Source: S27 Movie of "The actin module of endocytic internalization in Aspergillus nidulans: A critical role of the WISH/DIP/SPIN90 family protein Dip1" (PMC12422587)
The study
The authors film fluorescent reporters of actin filaments and endocytic proteins in living hyphae, and delete or inactivate actin regulators to test what each does in endocytosis and tip growth. One of these is Dip1, a WISH/DIP/SPIN90 family protein that activates the Arp2/3 complex without a pre-existing actin filament.

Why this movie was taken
It shows tropomyosin in a hyphal tip cell lacking Dip1 (dip1Δ; the label in the frames reads "did1-delta"). The only marker is TpmA-GFP, tropomyosin fused to GFP, made alongside untagged tropomyosin because the fusion alone does not sustain viability. Tropomyosin binds actin filaments and is the standard reporter for actin cables used in secretion. Single panel, shown in inverted grey, so darker means more TpmA-GFP; the rounded hyphal tip is at the top. Filmed at 5 frames per second; the printed clock (seconds.milliseconds) runs from 00.000 to 39.600. No scale bar is given.

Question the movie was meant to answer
Where is tropomyosin found in a hyphal tip without Dip1, and how does its distribution change over time?

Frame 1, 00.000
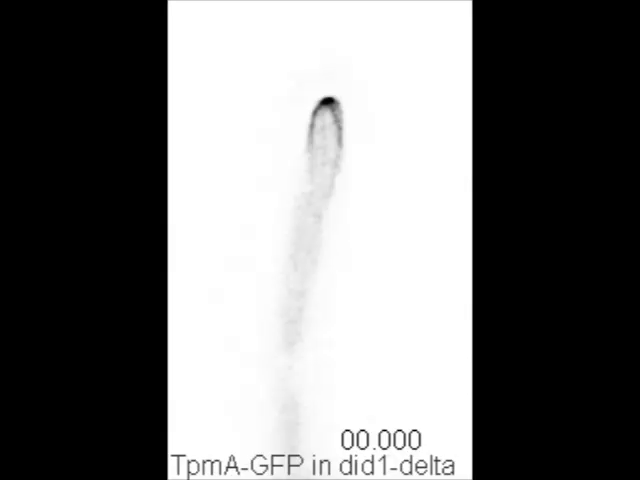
A hypha grows by sending secretory vesicles to its tip, where they fuse and supply membrane and wall-building enzymes. From work in *A. nidulans* and other fungi, formins at the apex assemble unbranched actin filaments, which tropomyosin coats and stabilises and along which myosin-5 moves vesicles over the last stretch. Just behind the apex, a collar of endocytic patches built from Arp2/3-branched actin retrieves membrane and cargo for recycling. The two networks draw on a shared actin pool, and in yeasts fimbrin helps keep tropomyosin off patches. Dip1 lets Arp2/3 start a filament without an existing one, so its loss should hamper patch initiation; the movie asks what then happens to tropomyosin-decorated actin.

At the start, this dip1Δ cell is still strongly polarised: TpmA-GFP forms a dense cap at the extreme apex, probably where formin-made filaments converge. TpmA also lines the cortex down both flanks for roughly one to two hyphal widths, about where an endocytic collar would lie, then fades to a weak, diffuse signal, probably mostly unbound protein. The flank signal could be cables running under the membrane, or tropomyosin on filaments in the collar region that patches would normally occupy. One still frame, without a patch marker or wild type, cannot separate these.

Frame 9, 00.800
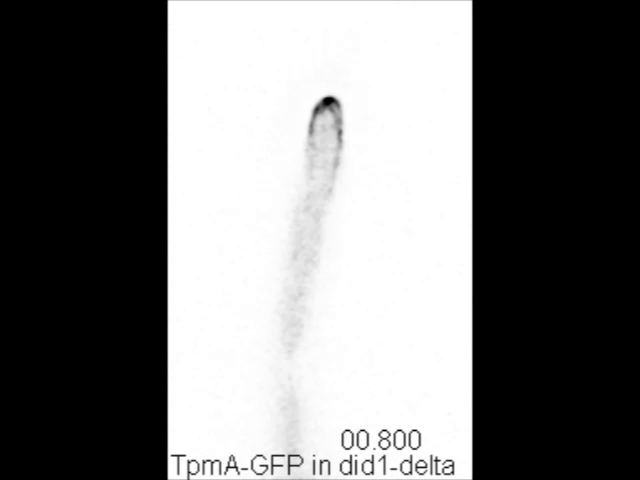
The dip1Δ tip keeps its polarised tropomyosin array, with filaments fanning back from a steady apical focus: the TpmA cap stays at the apex through these 0.8 s. On one shoulder, TpmA splits into an outer line along the cortex and an inner, oblique streak that leaves the cap and rejoins the flank farther back. This split is already present in the first frames, so it is an existing arrangement and not something built by 00.800. On the opposite shoulder, a dense spot of TpmA sits where the lining meets the cap and remains there. The flanks look more uneven at 00.800 than at 00.000, but the first frame is coarsely compressed, so that difference says little about the cell. Streaks joined to the cap fit cables radiating from apical formins better than isolated endocytic patches, though the uneven flank could still include tropomyosin on collar-region actin.

The apex does not visibly advance, as expected: *A. nidulans* hyphae typically extend around a micrometre or less per minute, so growth here would be only about ten nanometres. Farther back, TpmA stays weak and diffuse; the changing grain there is within noise and compression.

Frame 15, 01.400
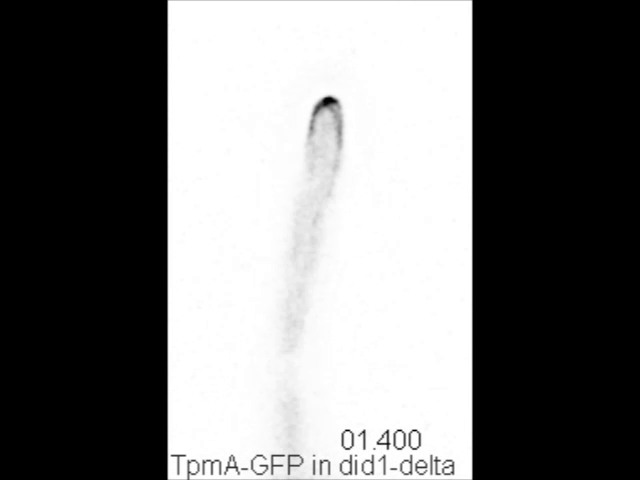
The dip1Δ tip keeps its tropomyosin array in place: over these 0.6 s the TpmA cap neither moves nor spreads, and both flanks stay decorated. The inner streak on one shoulder remains, and the dense spot on the other is still distinct at 01.200 before smoothing into the lining by 01.400, so some local concentrations of tropomyosin-coated filaments last about a second. The flanks end as a fairly smooth arch from the cap.

The finer change between broken and continuous lining, from one frame to the next, is partly noise, so it gives no lifetime and does not separate cables from endocytic patches. In fission yeast a patch's actin lasts about twenty seconds overall (PMC6977972), so patches, if TpmA marked them, should outlast this interval.

Farther back, diffuse TpmA remains interrupted by the same pale stretch. A large organelle such as a nucleus or vacuole may exclude the protein there, or the hypha may dip out of focus; nothing shows actin remodelling.

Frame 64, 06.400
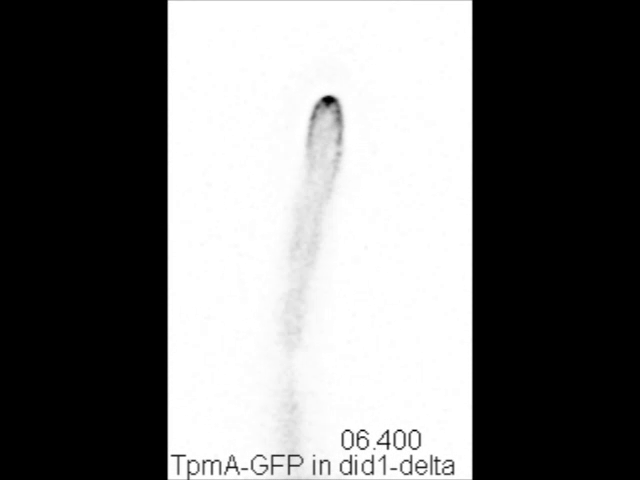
The dip1Δ tip keeps tropomyosin focused at the apex for another five seconds, while TpmA on the cortex behind it travels away from the tip. The cap does not disperse and now tapers inward as a compact wedge, which would fit filaments converging on apical formins. Along one flank, the fairly continuous lining resolves by about 04.800 into a row of small dots, still present at 06.400 and reaching back about two hyphal widths.

On both flanks the dense and weak stretches shift rearward together, at very roughly 0.05 hyphal widths per second. Steady movement away from the apex fits tropomyosin carried on cables that lengthen from apical formins, so that beads mark uneven coating or bundling along a moving cable. Patches normally form at fixed cortical sites and so should not all drift back in step, although some drifting patches cannot be excluded. In wild-type *A. nidulans*, GFP-TpmA marks cables and the Spitzenkörper but no patches (PMC4860496). Loss of Dip1 could change that, for instance if fewer branched patches leave more actin for tropomyosin.

Farther back, the diffuse pool shows no sustained change.

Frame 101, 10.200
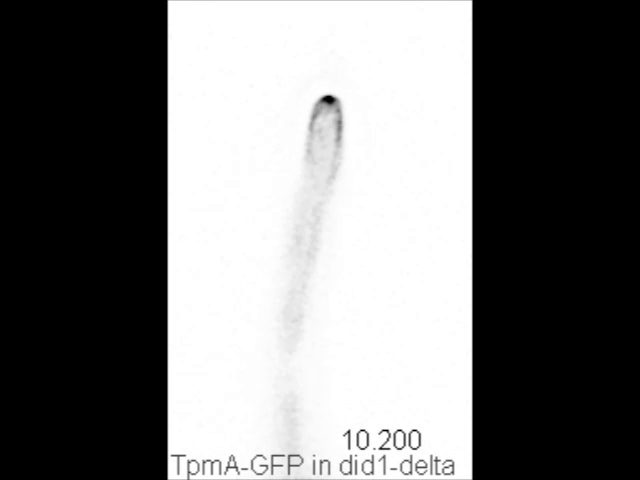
The dip1Δ tip keeps the same tropomyosin layout for nearly four more seconds while its cortical filaments stream rearward. The TpmA cap stays compact at the apex, so apical filaments are probably being replaced about as fast as they leave. Behind it, the row of dots along one flank becomes less distinct from about 08.400. By 10.200 that flank carries a denser, more continuous stretch close to the tip and only faint grains farther back. On the opposite flank, a dense stretch about one hyphal width behind the apex at 07.500 moves back by nearly half a width before fading, while short, oblique streaks run back from the cap at the shoulder.

Both flanks now shift rearward at about 0.1 hyphal widths per second. A dense stretch that keeps moving along the membrane, and beading that merges into a line, fit cables fed from the apex better than a stable set of tropomyosin-bearing patches. Single dots are too faint to give lifetimes.

Farther back, TpmA remains weak, and the pale stretch stays in place on this timescale.

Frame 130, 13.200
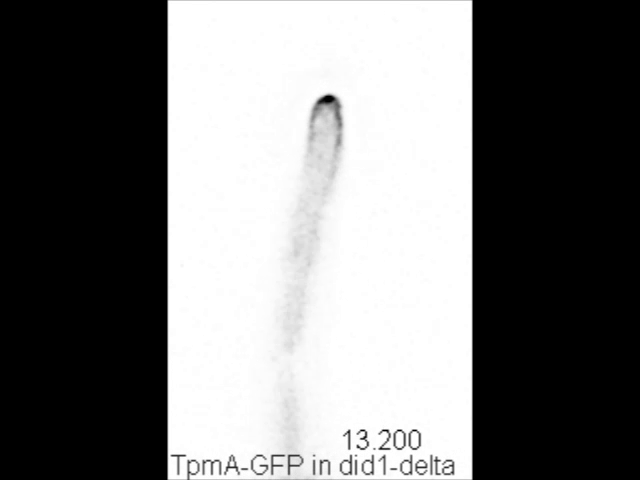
The dip1Δ tip briefly carries less cortical tropomyosin while keeping its apical focus. TpmA on the more weakly lined flank falls by about a quarter between 10.200 and 12.200, then partly recovers by 13.200; the denser flank dips less and regains its strength. The thinned zone begins near the shoulder and moves rearward, as expected if, for a second or two, fewer decorated filaments left the apex on that side. The diffuse pool also dips slightly, so a small focus change probably adds to the effect.

The oblique streaks on one shoulder give way to a lining that follows the membrane, so by 13.200 both flanks join the cap in an arch around a paler interior. Filaments there have probably swung against the cortex or been replaced.

The opposite flank keeps TpmA dense close to the tip, even as its grain moves. This subapical enrichment outlasts the individual streaks and dots, suggesting that a zone of cortex keeps tropomyosin-coated filaments while single filaments move through it or turn over. Whether that zone coincides with the endocytic collar cannot be judged without a patch marker.

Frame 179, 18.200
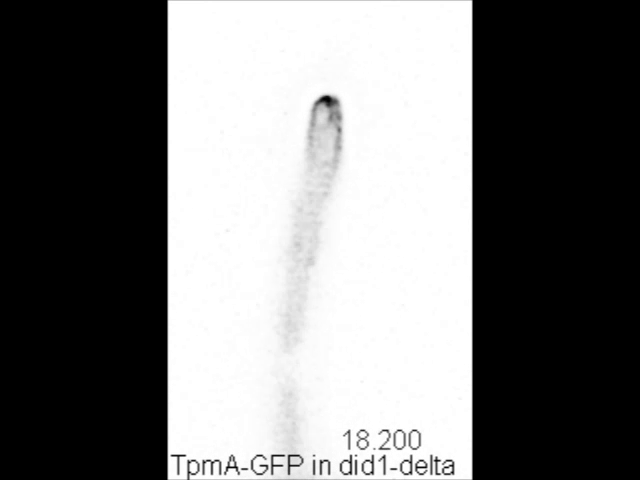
The dip1Δ tip now breaks its even arch of tropomyosin, as filaments on one side extend off the cortex into the apical cytoplasm. Until about 15.800 the TpmA cap and both flanks hold their earlier layout. From 16.600 TpmA appears inside one shoulder, and by 18.200 it forms a dense, irregular streak running back from the cap, beside a pale pocket that has been distinct for about a second. The cap also looks less compact, with TpmA spreading inward and toward that shoulder.

Because this inner signal joins the cap and lasts over a second, it fits a cable or bundle better than a cortical patch. Apical formins may have fed new filaments inward, or an existing cable may have swung away from the membrane; a small focus shift could also contribute.

The nearer flank becomes more beaded again, so beading recurs rather than marking a one-way change, and the grain on both flanks still moves rearward. The diffuse pool farther back looks slightly denser than before, which focus or compression could explain.

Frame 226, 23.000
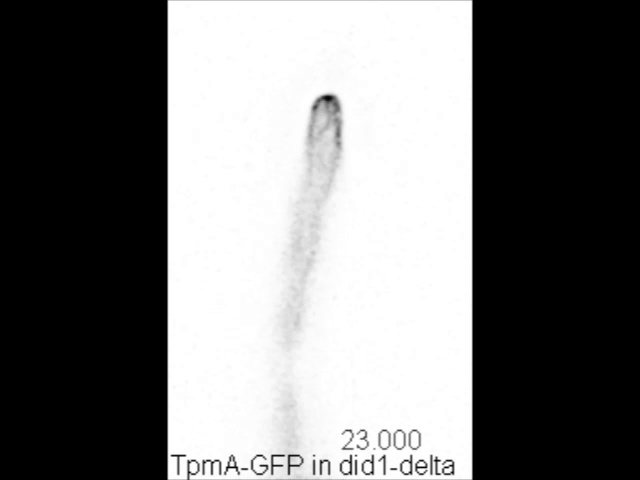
The dip1Δ tip keeps tropomyosin-coated filaments looped through its apical cytoplasm, framing a region that TpmA does not enter. The pale pocket just behind the cap becomes rounder and lasts until about 20.800; at 19.000 to 19.600 TpmA runs from the cap down its inner side and curves beneath it. The pocket lasts about three and a half seconds in all, so it is not a flicker. It may hold an organelle or packed vesicles that filaments bend around, or simply be the gap between two cables.

The dense inner streak then thins. Around 22.200 TpmA mostly outlines the cortex, with a faint second line inside one shoulder. By 23.000 a fine, curved strand descends from the cap and crosses obliquely toward one flank, setting off a new pale area.

A continuous strand crossing the interior is strong evidence for a cable, since endocytic patches form at the membrane. So this mutant tip probably still builds cables from apical formins without Dip1. The frames cannot show whether one cable swings or successive cables replace each other. On the flank with the strongest subapical TpmA, a dense stretch drifts slowly rearward, as the flanks did earlier.

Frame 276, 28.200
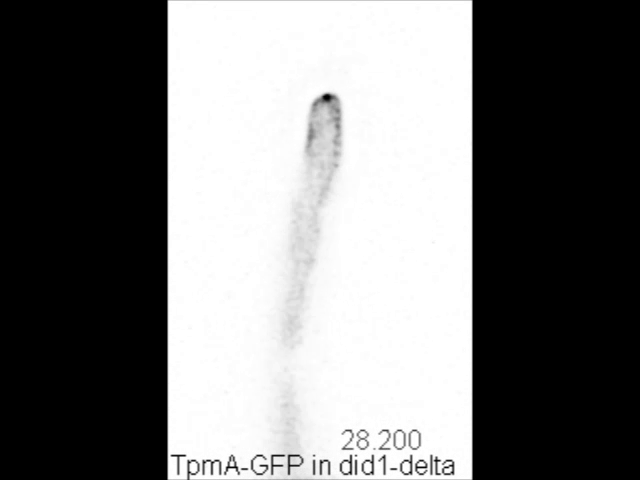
The dip1Δ tip evens out its two flanks while its apical focus tightens. The flank that was weaker until 23.000 gains TpmA by about a third, and its densest stretch moves from near the shoulder at 24.000 to about one hyphal width behind the apex by 28.000, leaving weaker TpmA between it and the cap. A stretch that slides back along the membrane and away from the cap fits a cable segment carried rearward, or one released from the apex, better than a patch cluster held in place.

Oblique TpmA strands cross the apical cytoplasm until about 27.400; one keeps nearly the same path from 25.400 to 26.400. At 28.200 none stands out, but the interior as a whole carries more TpmA than at the start of this interval, so the filaments there have probably changed path or level and not withdrawn to the cortex. The broad cap is now a compact dot, perhaps because fewer decorated filaments fan out from the formin site.

On the other flank, TpmA breaks into short bars near the shoulder at 27.400, then into a row of dots reaching back about two hyphal widths. Their pattern has also been drifting rearward, so beaded cables explain them more simply than patches, though only a patch marker could identify them.

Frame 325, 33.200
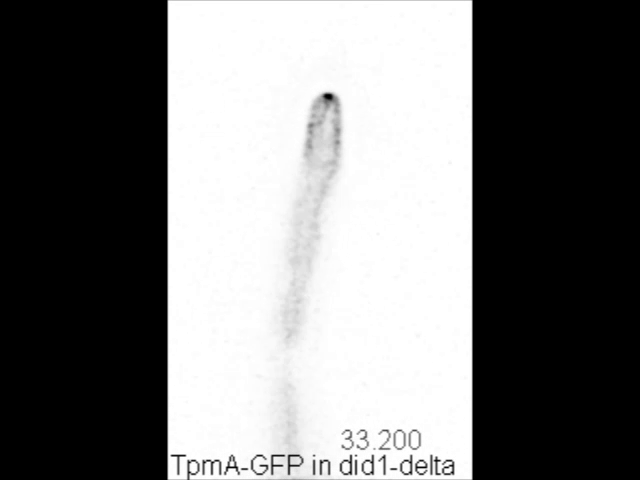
The dip1Δ tip goes on threading tropomyosin-coated cables through its apical cytoplasm; the strand-free view at 28.200 lasted less than half a second. By 28.600 an oblique strand again runs inward from one flank, and short strands and grains change arrangement there over the next seconds. By 33.200 a strand runs from the cap obliquely to that flank, beside a pale lane of cytoplasm, much as at 23.000. Repeated cables joined to the cap suggest that apical formins, or whatever anchors filaments there, keep working without Dip1. The cap flattens along the apical membrane around 31.600 and is compact again by 33.200. In wild-type *A. nidulans* the formin-bound ends of cables can slide along the apical membrane (PMC4860496), which could produce such a change.

Both flanks stay decorated and mostly beaded. On the flank nearest the strand, dense stretches keep moving rearward, at about 0.1 hyphal widths per second, and a new one appears nearer the tip by 33.000; the other flank drifts more slowly. The interior strand is beaded too, though it lies off the membrane, so a beaded look alone does not identify endocytic patches. Along the other flank, a thin TpmA line also extends past the hypha's bend in several views, too long for a collar patch.

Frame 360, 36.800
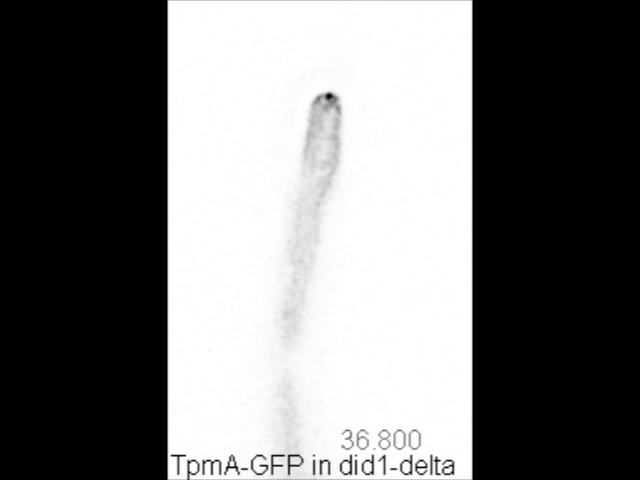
The dip1Δ tip loosens its subapical tropomyosin array while keeping the apical focus. The oblique strand seen at 33.200 is still faintly visible at 33.800, then gives way to diffuse, shifting TpmA streaks inside the same flank. The cap extends a short wedge inward around 35.000, and a short bar appears on the opposite shoulder by 36.200. At 36.800 the cap is a small dot, with TpmA arching over both shoulders. Between 34.000 and 36.800 both flanks behind the shoulders lose about a quarter of their TpmA signal and become less beaded, whereas the shoulders keep theirs.

Decorated filaments along the flanks have probably thinned or dispersed, or fewer have been fed back from the apex. Bleaching alone would not spare the shoulders and should dim the diffuse pool as much, yet that falls by only about a tenth; a slight focus change could still contribute.

Along one flank, TpmA follows the cortex past the hypha's bend, about three hyphal widths from the apex, for most of this interval, with no loss to match the flanks nearer the tip. A line this long fits a cable running under the membrane better than collar patches, and agrees with the rearward movement seen on both flanks earlier.

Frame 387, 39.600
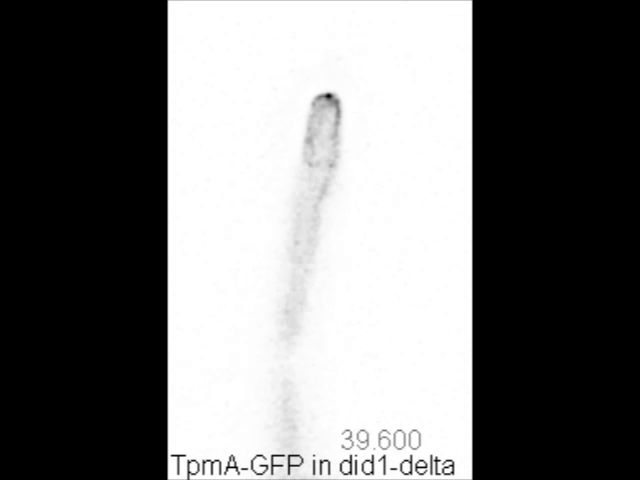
The dip1Δ tip rebuilds cortical tropomyosin on one shoulder only, so the loosening at 36.800 is not reversed before the movie ends. The cap stays at the leading point of the apex and is now at its smallest. From about 38.000 TpmA thickens along one shoulder by roughly a fifth, and by 39.200 a dense, slightly beaded line runs from the cap down the start of that flank; filaments there were probably assembled at the apex or swung back against the membrane. Farther back, that flank recovers only slightly, and the opposite flank stays weak and grainy, with TpmA spread inward. Past the bend, the thin cortical line persists to the end, which supports a cable under the membrane. Dots crossing the hypha about two widths back may be partly compression, so I would not call them a ring.

Over the whole movie, tropomyosin keeps an apical focus and an enriched subapical zone, while strands rearrange within seconds and, until the flanks thin near the end, the cortical pattern moves rearward. Dip1 is therefore not needed to keep tropomyosin polarised here, and the rearward movement favours cables as the main source of the flank signal. Whether some tropomyosin also sits on collar-region actin needs a patch marker.

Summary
A hypha grows by delivering vesicles to its apex along formin-made, tropomyosin-coated cables, while Arp2/3-branched patches behind the tip retrieve membrane. Without Dip1, which should hamper patch initiation, this tip stays polarised. From 00.000 to 39.600, TpmA keeps an apical focus and an enriched zone along both flanks for about one to two hyphal widths, with weak, diffuse signal behind. Within that zone, the decorated actin rearranges in seconds and moves in one direction: for most of the movie, dense and weak stretches on both flanks travel away from the apex at about 0.07 to 0.08 hyphal widths per second. Strands joined to the cap cross the apical cytoplasm at 18.200, 23.000 and 33.200, and at 19.000 they loop around a pale pocket. Together these fit cables fed continuously from apical formins. Two slower trends overlie the fluctuations: the cap shrinks to a dot, and both flanks thin after about 34.000, with only one shoulder recovering by 39.200.

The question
Mostly, for this one cell. The movie shows clearly where TpmA lies: at the apex throughout, along the subapical cortex, and at times in strands through the apical cytoplasm. It also shows that the layout persists while its contents stream rearward. That movement favours beaded cables over fixed patches as the source of the flank dots, but does not exclude some tropomyosin on collar-region actin. Other evidence agrees: in wild-type *A. nidulans*, GFP-TpmA marks cables and the Spitzenkörper but no patches (PMC4860496), and in the study's Lifeact-GFP movies of dip1Δ tips, long actin lines run from the apex along the flanks, with rounder dots mostly farther back. In the study's wild-type TpmA-GFP movie, hyphae also carry an apical spot with streaks and dots close behind it, so subapical tropomyosin is not itself peculiar to the mutant. Whether its amount or movement differs cannot be told from single cells filmed at different rates.

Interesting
1. The flank pattern moves rearward. If this hypha is 2 to 3 µm wide, the speed is about 0.15 to 0.25 µm/s, below the 0.58 µm/s at which TpmA-marked cables elongate in wild type (PMC4860496). The two measures differ, and no scale is given. I am fairly confident of the direction, less of the cause. Wild-type TpmA filmed at the same rate, and formin inactivation, would test it.

2. The apical focus shrinks about fourfold in area, from a broad cap at 00.000 to a small dot at 39.600, while the diffuse pool does not fall overall. Bleaching alone therefore does not explain it; fewer filaments may be converging there, or focus may have drifted. Imaging formin SepA with TpmA in z-stacks would help.

3. The tip may be growing, but this is uncertain. The apex ends about a tenth of a hyphal width ahead of its start, yet the edges of the pale stretch farther back shift toward the tip by at least as much, so drift or a moving organelle cannot be separated from growth. Minutes-long filming with a wall stain would test it.

4. Late on, TpmA follows one flank past the hypha's bend (28.200, 39.600). A long cable may run under the membrane there, perhaps carrying vesicles; I am moderately confident of the line, less of its function. Three-dimensional imaging with labelled myosin-5 would test this.

